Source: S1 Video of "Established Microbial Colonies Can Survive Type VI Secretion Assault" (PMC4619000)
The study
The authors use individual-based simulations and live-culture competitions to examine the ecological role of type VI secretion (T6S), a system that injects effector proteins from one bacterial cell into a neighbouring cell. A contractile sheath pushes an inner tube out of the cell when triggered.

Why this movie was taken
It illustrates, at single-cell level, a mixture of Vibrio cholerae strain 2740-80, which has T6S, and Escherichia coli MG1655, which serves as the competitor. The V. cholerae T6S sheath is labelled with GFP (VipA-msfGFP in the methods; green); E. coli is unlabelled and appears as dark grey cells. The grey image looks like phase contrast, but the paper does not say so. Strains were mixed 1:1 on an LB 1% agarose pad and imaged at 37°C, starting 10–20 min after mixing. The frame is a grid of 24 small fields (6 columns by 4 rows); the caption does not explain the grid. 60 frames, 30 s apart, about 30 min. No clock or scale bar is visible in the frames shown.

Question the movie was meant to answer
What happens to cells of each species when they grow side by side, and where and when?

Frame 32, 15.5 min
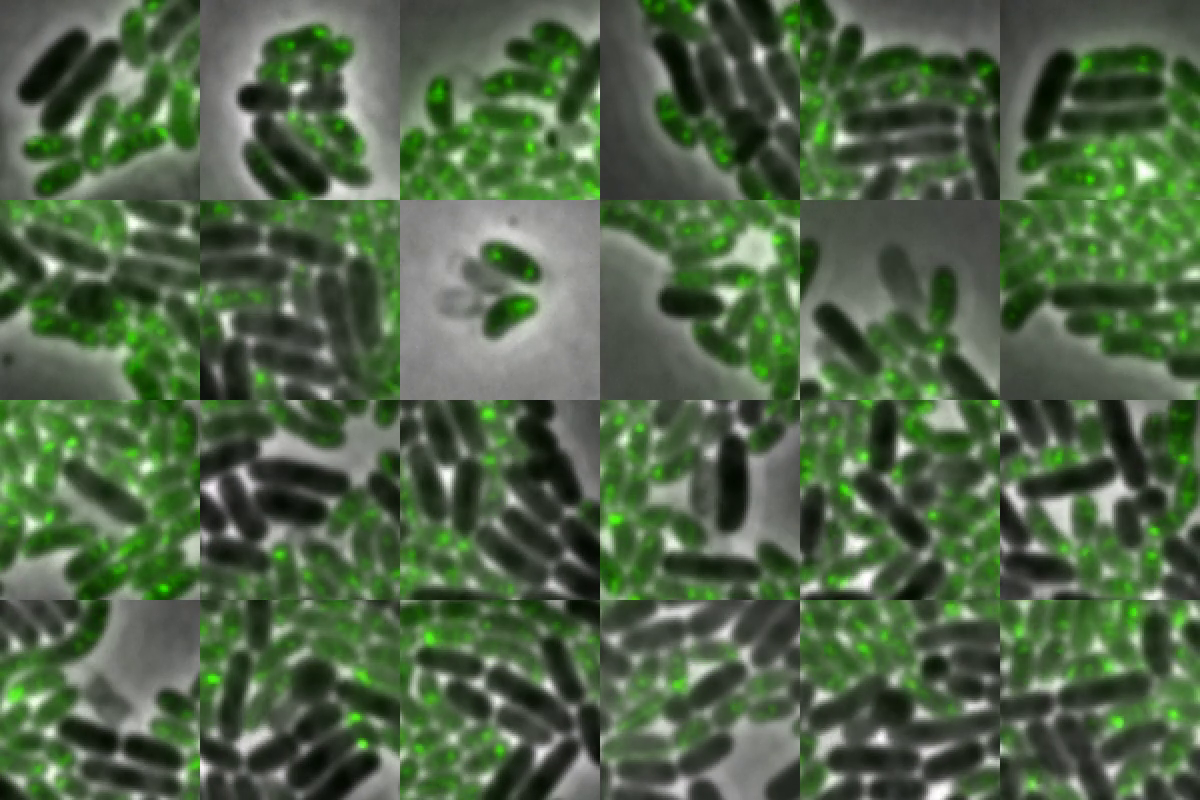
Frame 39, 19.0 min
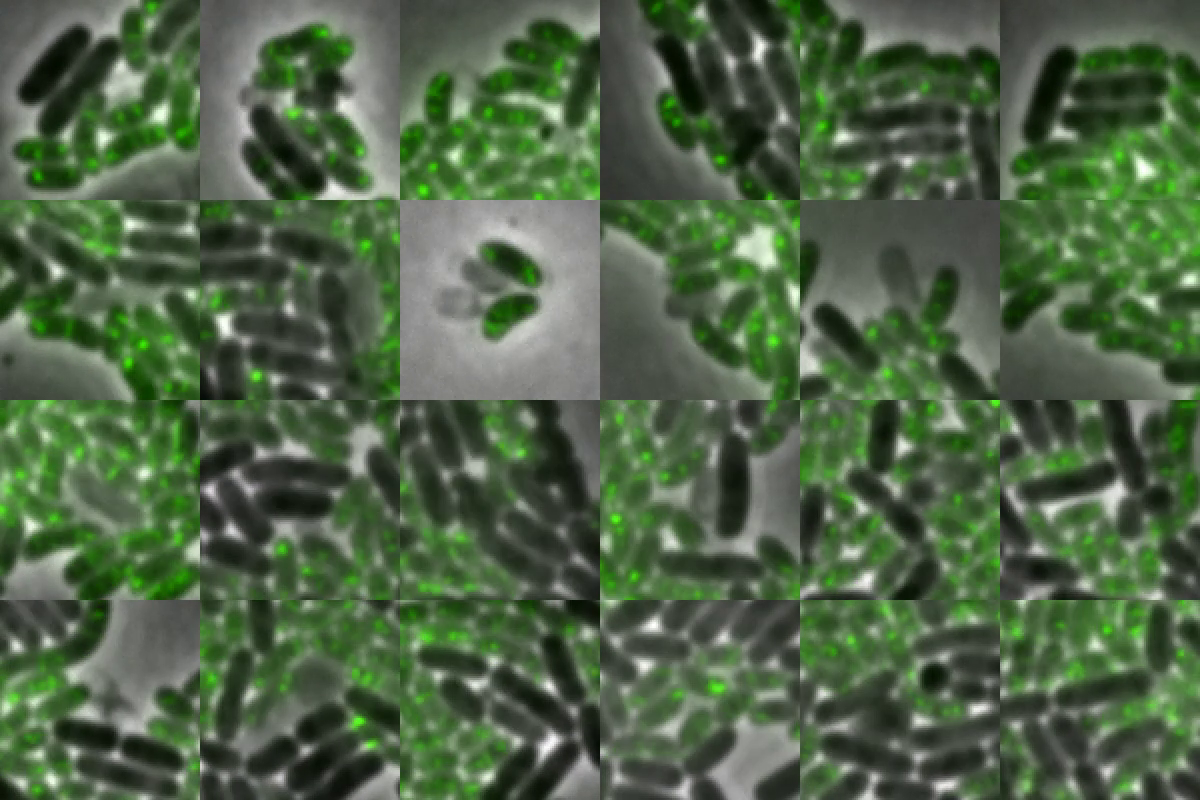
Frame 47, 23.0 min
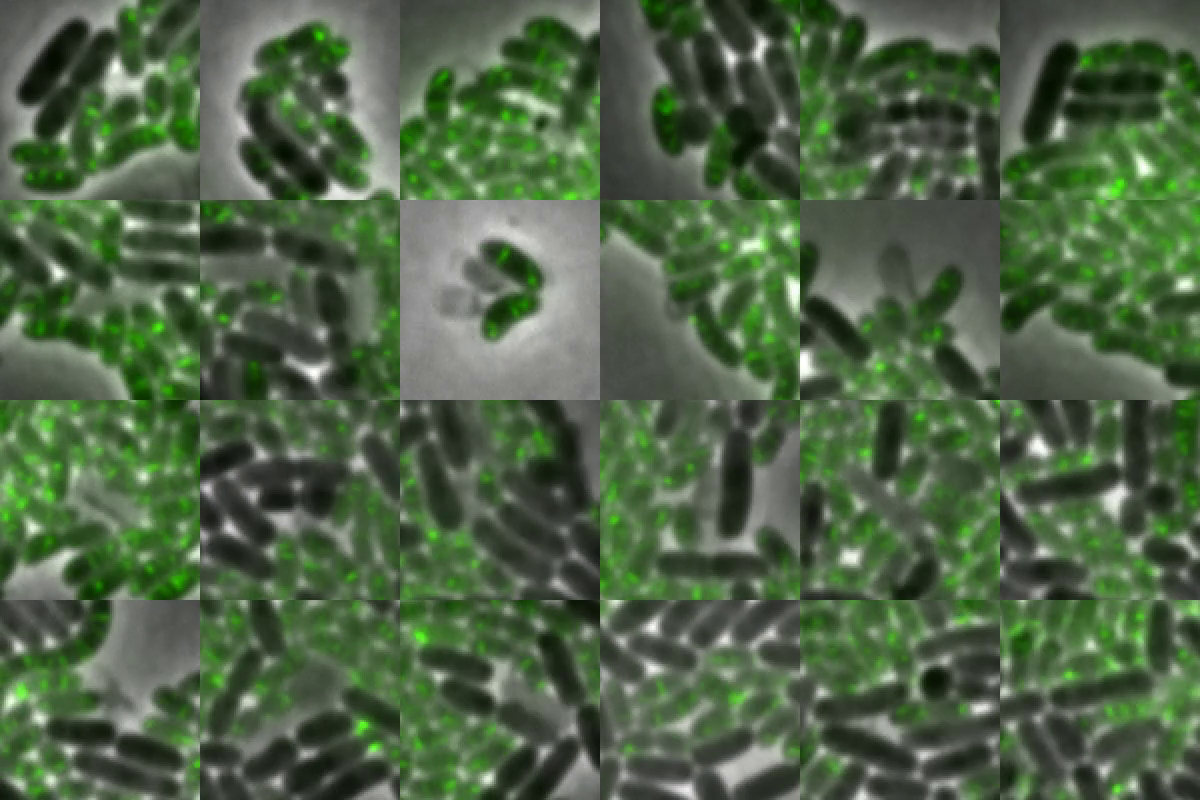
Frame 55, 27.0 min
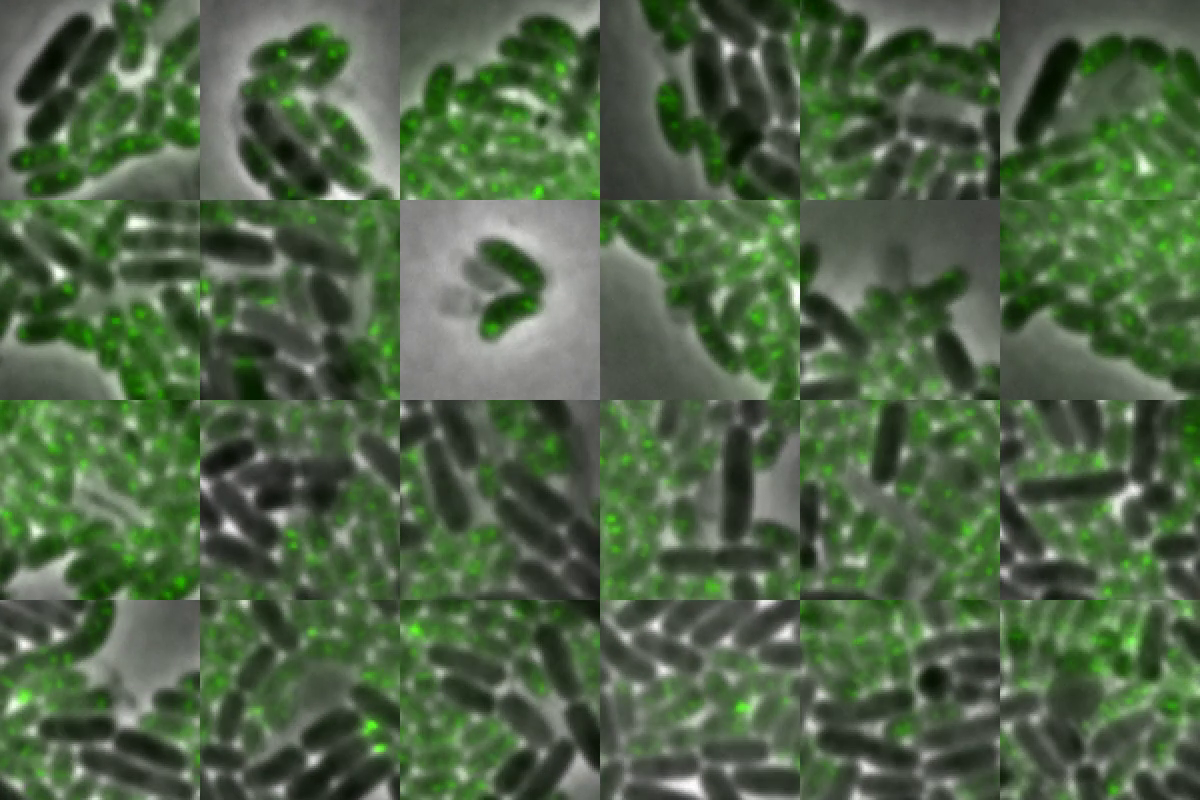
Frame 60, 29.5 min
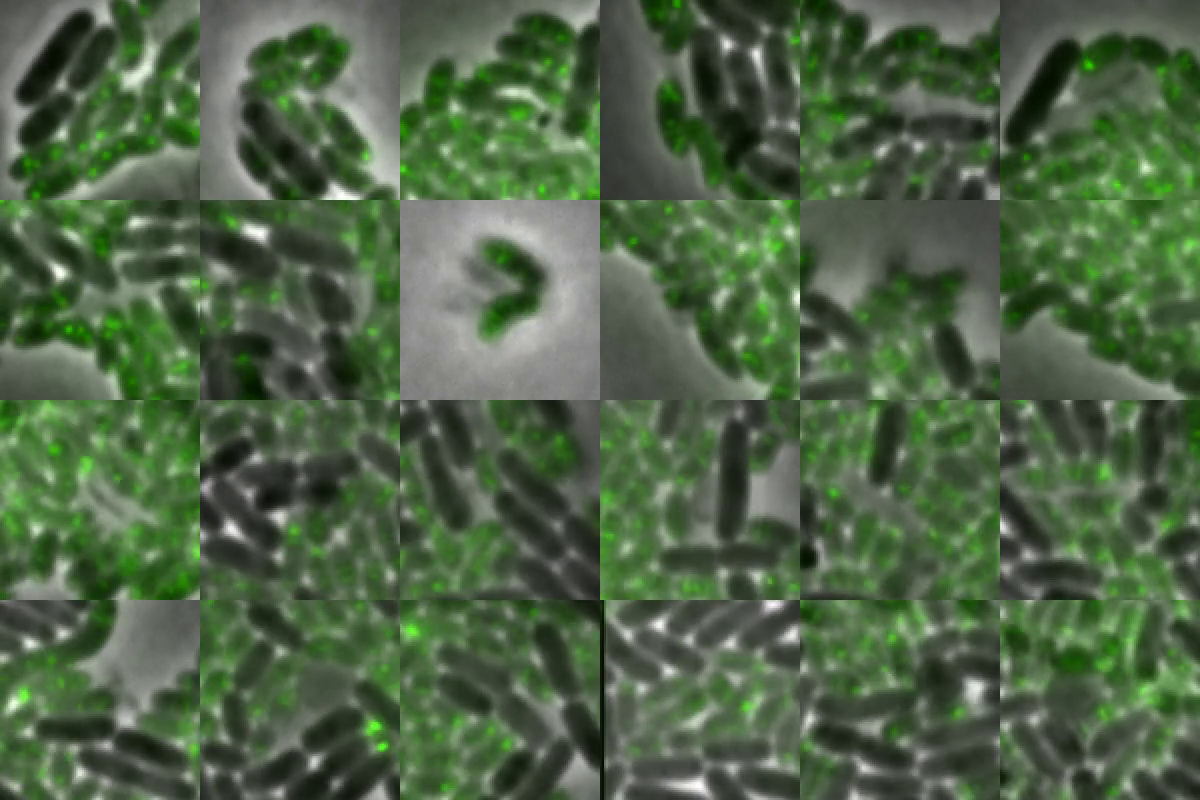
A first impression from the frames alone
A VipA-msfGFP cluster stays bright in nearly one place for about 14 minutes. In the frames, two or three very bright VipA foci sit beside the E. coli stack from about 15 min and are still there at 29.5 min, while foci elsewhere change from frame to frame. It is established that sheaths assemble, contract and are dismantled by ClpV, normally well within this time. Inference: this cell may hold a contracted sheath that is not recycled, may carry an aggregate, or may refire repeatedly from one site at the E. coli contact. The notes describe VipA only as rearranging, so this is an exception. Neighbouring E. coli in the stack remain dense, so a bright focus need not mean effective killing.

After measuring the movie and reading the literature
Long-lasting sheath-protein spots in one attacker cell
In what looks like one cholera bacterium lying beside E. coli, two bright spots of the toxin-injector's sheath protein lasted the whole 30-minute movie without the on-off cycling expected of working injectors, most likely because they are inactive clumps or sheaths that were never recycled.

The main limit first: this is one pair of foci, in what looks like one cell, in one of 24 fields, and the tests that would give the cause (ClpV marker, 2-5 s imaging, prey-free or T6S-negative controls) cannot be run on these movies.

V. cholerae kills neighbours with a spring-loaded sheath that assembles in 20-30 s, contracts, and is disassembled by ClpV over tens of seconds (PMC4632598). A VipA spot lasting many minutes is therefore worth checking.

The spot is real. Two foci lie at opposite ends of a small V. cholerae cell beside an E. coli stack. One is tracked in 60 of 60 frames; the other in 37 of 37 from frame 24, and back to frame 1 when followed by position. So it did not begin at 15 minutes, when the first reader noticed it. Scrambled positions give no long tracks. The foci move with the cell, about 17 pixels over the second half.

They do not cycle. Neither drops below 0.93 of its own local median in any frame, while 16 of 19 long tracks in this movie step by 20-62% or have gaps. That argues against repeated firing from one site, though overlapping sheaths sampled every 30 s could hide resets. I favour deposits that are not recycled, either aggregated VipA or leftover sheaths. That is inference.

Several measurements cut against a neat story. At the start the pair was unremarkable in brightness (41st and 221st of 280 foci). The brighter focus peaks at frames 31-45 and then declines, and its rise at frames 30-34 coincides with a shift of the cell. Green signal between the foci is low, but within the low tail of the surrounding area, so depletion of free VipA is not established. The cell does not lengthen and is hard to see in phase late on, so a dead cell or trapped debris stays possible.

It is not unique. One more steady long track exists in this movie, and 4 of 19 long tracks in S4 Video are equally steady. The touching E. coli stay dense, which with one cell says nothing about killing.

The source paper does not report it; Fig 1b shows another tile and Fig 4e a wide field, and S1-S3 Texts have no match. Nearest known is PMC7545191: polar VipA foci resembling inclusion bodies in V. cholerae T6SS mutants. What remains new is one 30-minute time course in a T6S+ strain, of modest interest.

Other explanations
(1) Repeated assembly at a fixed envelope site, about 15%. For: stable TssM/TssL foci can seed sheaths repeatedly (PMC4632598); the foci touch E. coli. Against: no gap or reset in 60 frames, no elongated sheath at the foci. Overlapping sheaths at one pole could hide resets at 30 s.
(2) Debris, or contracted sheaths from a dead cell trapped in the gap, about 15%. For: body small, not lengthening, poorly seen late in phase, low GFP. Against: a dark body lies between the foci to about f30.
(3) Different foci or cells passing through, about 5%. Against: unbroken tracks, null 0.
(4) Focus, projection or display effects, about 5% as the main cause. They may explain part of the f30-34 step, not 30 min of persistence.
Stuck extended sheath is counted in the 20% above. For: only 85 of 159 wild-type sheaths contracted within 5 min (PMC5797969). Against: compact foci, not rods.
Killing: the touching E. coli remain dense to f60. With n = 1 cell this does not test killing.

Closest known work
Nearest: PMC7545191 (opened): V. cholerae baseplate and membrane-complex mutants show mainly polar VipA foci 'that resemble inclusion bodies of protein aggregates'. Same: protein, species, polar foci. Differs: T6SS mutants, counted on single frames. Left as new: a 30 min time course of such foci in a T6S+ strain with prey, n = 1 cell.
PMC5511345 (opened): scores VipA-msfGFP as 'dynamic or static'; 1,007 of 1,122 cells were spheroplasts with dynamic sheaths. Differs: ampicillin, 5 min movies.
PMC5797969 (opened): mutant sheaths static for over 1 h; 85 of 159 wild-type sheaths contracted within 5 min. Differs: mutations, rods.
PMC4632598 (opened): cycle times, ClpV disassembly, repeated assembly from stable foci.
PMC4594159 (opened): Serratia TssH may remove non-productive sheaths.
Kapitein 2013 and Basler 2012: cited there, not opened; leads only.

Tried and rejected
Chance linking: rejected by nulls. Onset at f31: rejected, visible from f1. Frozen frames: rejected, every consecutive pair differs by 2.6-4.9 grey levels. Saturation: few pixels. Uniqueness: rejected; 1 more steady long track in S1 and 4 in S4. Counting all long tracks as static: rejected, 16 of 19 in S1 and 15 of 19 in S4 fluctuate or have gaps. My earlier claims that both foci brighten throughout and that diffuse GFP is clearly depleted: withdrawn or narrowed.

